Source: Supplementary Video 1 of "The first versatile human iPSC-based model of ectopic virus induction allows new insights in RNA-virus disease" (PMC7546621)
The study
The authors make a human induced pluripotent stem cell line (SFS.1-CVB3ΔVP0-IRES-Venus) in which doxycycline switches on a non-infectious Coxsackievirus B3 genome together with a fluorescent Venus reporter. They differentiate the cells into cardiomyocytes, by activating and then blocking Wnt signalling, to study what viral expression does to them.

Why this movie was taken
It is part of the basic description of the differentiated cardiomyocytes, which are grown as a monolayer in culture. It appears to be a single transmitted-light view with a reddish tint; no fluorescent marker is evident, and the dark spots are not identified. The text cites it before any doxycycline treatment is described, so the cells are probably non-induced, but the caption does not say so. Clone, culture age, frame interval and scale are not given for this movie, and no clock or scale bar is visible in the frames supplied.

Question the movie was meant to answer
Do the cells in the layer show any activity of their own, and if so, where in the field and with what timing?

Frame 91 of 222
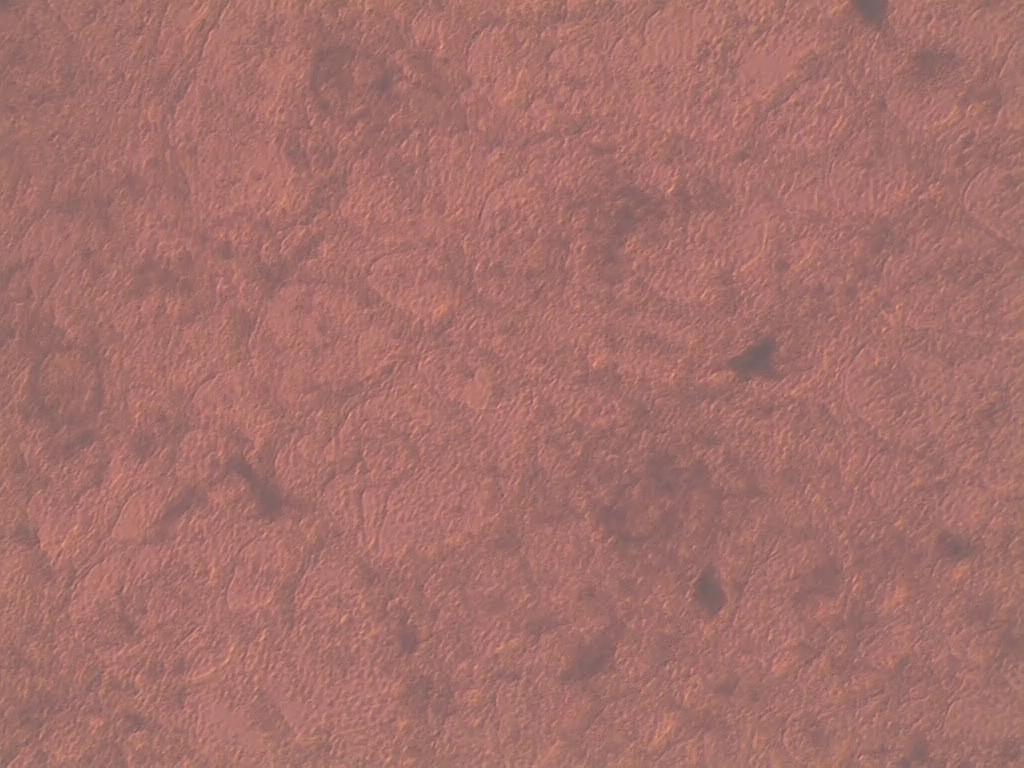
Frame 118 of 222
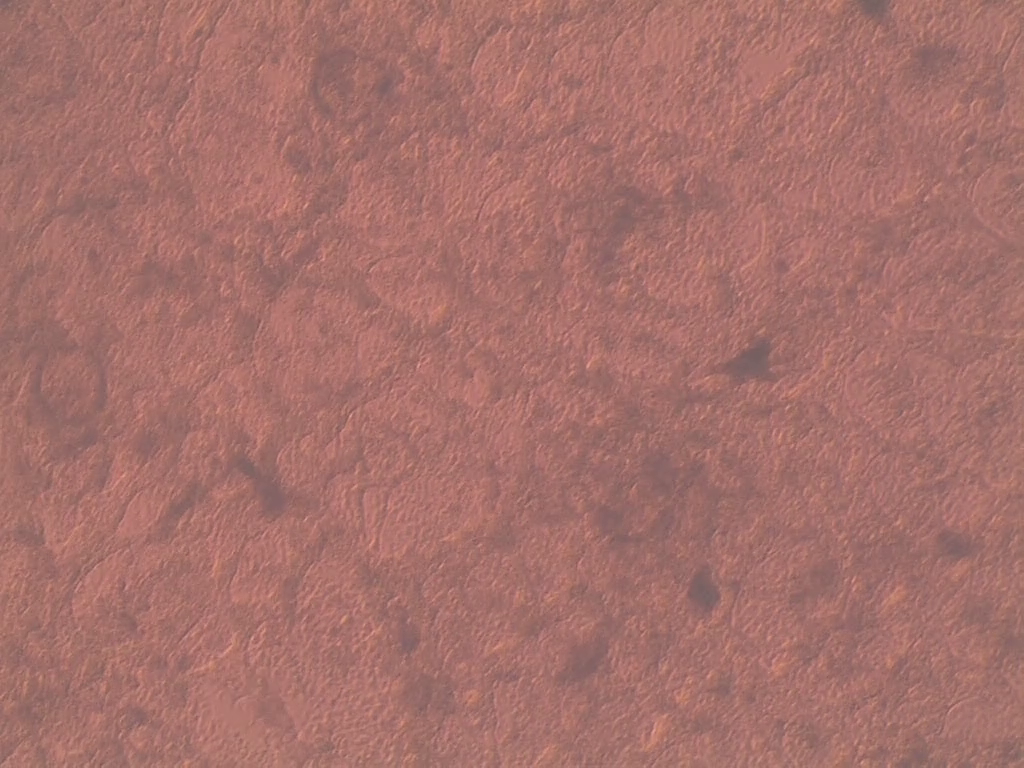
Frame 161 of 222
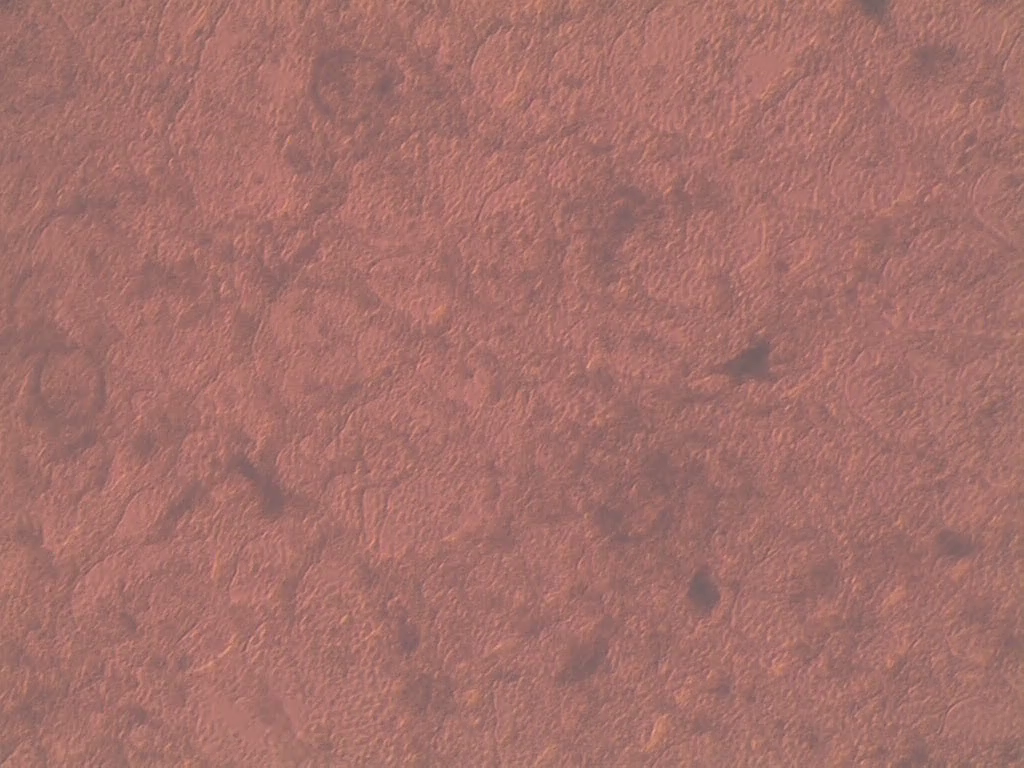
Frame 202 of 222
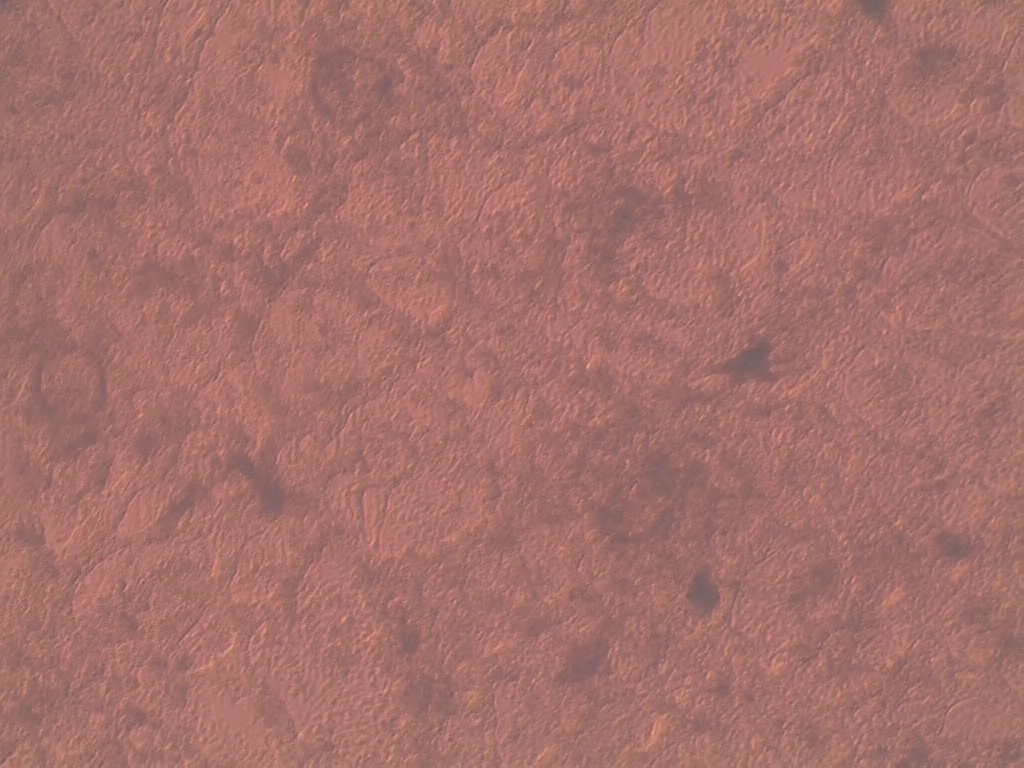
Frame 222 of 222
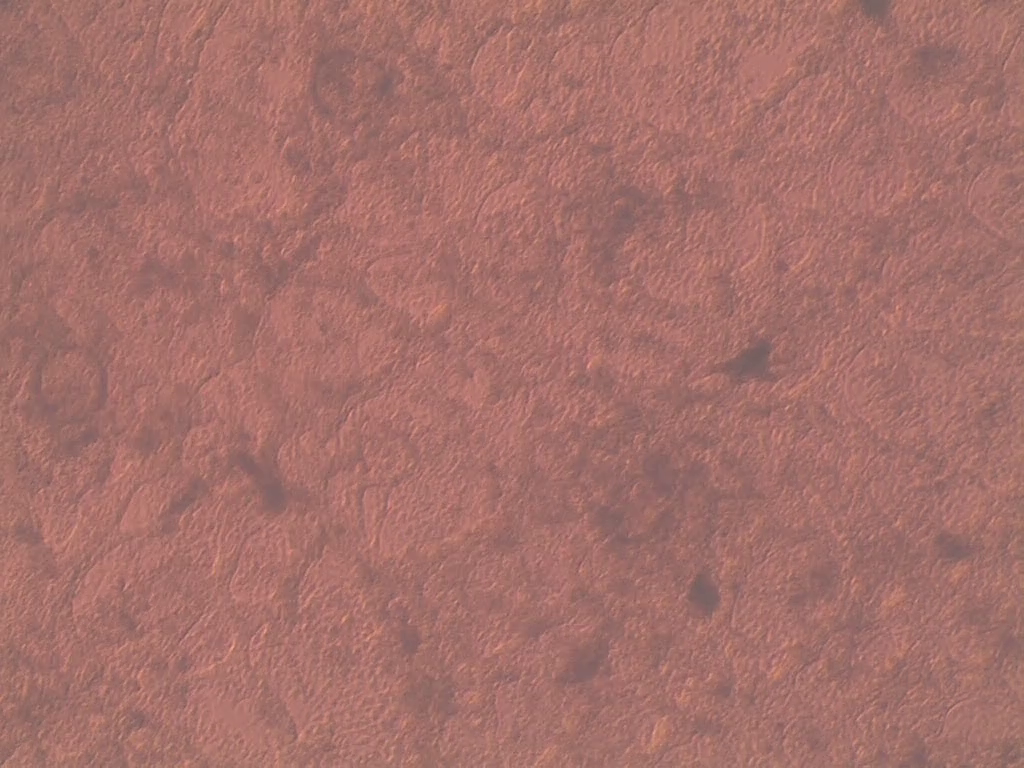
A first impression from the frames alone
The ring side starts contracting earlier relative to the outer side and stays early. Frames: by tracking, the elongated body's strokes come near frames 191, 201, 211-212 and 222. Continuing the earlier spacing of about 10.65 frames from its strokes near 84-85 and 159 would place the last three roughly a frame later. The outer margin and compact bodies keep their timing, and tissue along the connecting route is also early. Known: conduction through a partly recovered or weakly coupled zone can switch between stable delays. Inference: one segment between the two sides began conducting faster, or the wave switched to a shorter path. Nothing visible triggers it, and a baseline recording would be expected to stay fixed.

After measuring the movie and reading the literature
Half a heart-cell sheet repeatedly beats early
In one film of a beating sheet of human heart-muscle cells, the right side keeps steady time while the upper and left part jumps slightly ahead three times, each jump showing first at the top edge; twice it falls back within a few beats, and the third time it is still ahead when the film ends.

What cannot be tested comes first: there is no voltage or calcium signal, no view above the field, no longer recording and no comparable second movie. The cause therefore stays an inference. The timing change itself is well shown, in one field.

The sheet beats every 17.8 ticks of an uneven camera clock, and motion peaks at different times across it, from the right through the top to the lower left. The question was whether the side with the ring and elongated body moves earlier, relative to the right, from about frame 184.

It does. Scored beat by beat against templates that exclude the beat, 325 of 325 upper/left patches advance by at least half a tick, against 3 of 163 on the right and 0 of 325 in each of three sham comparisons. The elongated body gains up to 1.3 ticks and the ring up to 0.9. On the left a pure time shift explains nearly all of it. Uneven frames act on every patch at once and cannot do this.

The claim of one switch that stays is wrong. The same part jumps near frames 54 and 129 as well (306 and 273 of 325 patches), and both times returns over two to four beats. The third jump is largest and runs into the last frame. Each jump shows first along the top edge and moves to the lower left in about six to eight frames; the three onset maps correlate at 0.94-0.96. Nothing starts at the elongated body.

Some results go against a clean two-sided picture. In episode 3, 38 of 54 patches around the compact bodies and 37 of 88 at the bottom also reach half a tick. The ring is weak in episode 2 (6 of 16). The right drifts slowly late. Top-middle changes waveform at the end, so its 2-tick value is less secure.

I slightly favour a second spontaneous site above the view slipping ahead while locked to the rhythm on the right. A changing conduction delay is a close rival, although the delay does not visibly lengthen before a jump. A rotating wave is less likely, but winding tests were inconclusive.

The paper calls these cells spontaneously active and plots rates and QT intervals only. Moving pacemaker regions are known in stem-cell-derived sheets, nearest in PMC8920264, and edge origins in mouse cultures. This is a modest new case of known behaviour.

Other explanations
1. Delay of conduction into the upper/left part changes value (first reader's idea), about 35%. For: a fixed order of motion, and an advance travelling broadly the normal way. Against: not a stable switch (2 of 2 completed episodes relax), and onset is at the top edge rather than a seen segment of the route. A path change above the field cannot be excluded.
2. Rotating wave with a changed path, about 10%. For: motion fills most of the cycle and some loops give one full turn of phase. Against: winding differs between measures and loops, with large jumps, so inconclusive; an advance in one circuit should reach the right, which stays regular.
3. Uneven, dropped or repeated frames, under 2%. Uneven frames are real but act on all patches at once.
4. Drift, focus or tracking error, about 3%. For: slow x drift, poor late top-middle fit. Against: shams 0/325, injection recovered, three matching sweeps.
5. Mechanical tug from outside, about 5%; not excluded, especially for the late top-middle waveform change and the late bottom and compact-body shifts.

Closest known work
Nearest: PMC8920264 (opened, passages): the pacemaker region relocates in 21 of 30 electrode-array recordings of 2D stem-cell-derived cardiomyocyte cultures, with transitional states. Same: spontaneous changes of activation timing in such sheets. Different: scores moves of the origin, electrically; not a sub-period advance of one part that relaxes while another part stays steady.
PMC9541716 (opened, passages): mouse ventricular cultures; activity starts at the edge and its origin switches frequently. Same: edge origin, beat-to-beat change. Different: species, electrical method, global vectors.
PMC4452796 (opened, passages): rat monolayers with several initiation sites and, on glass, reentry.
PMC9135279 (opened, passages): software detecting translocations.
PMC5339708 (opened, passages): human ESC-derived sheets, pacemaker at array edge, stable over 20 minutes, moving over days.
PMC12900431 (opened, passages): phase resetting of human iPSC-cardiomyocyte spheroids by imposed stimuli.
PMC7511828, PMC9299844 (search abstracts only): motion in human iPSC-derived monolayers is complex, a caution about reading motion as activation.
Left as new: only the form of the event, in one field.

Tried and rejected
Frame loss near 184: spacing is uneven but global. Filter edge artefact at the movie end: same result with only a slow trend removed. Chance: three shams give 0/325 upper/left patches. Shape change mistaken for shift: rejected on the left, partly true in top-middle. Single lasting step: rejected by two earlier episodes. Start near the elongated body: rejected by onset maps. Progressive lengthening before each jump: not seen. Reentry by winding: inconclusive. Video 2: no regular rhythm.

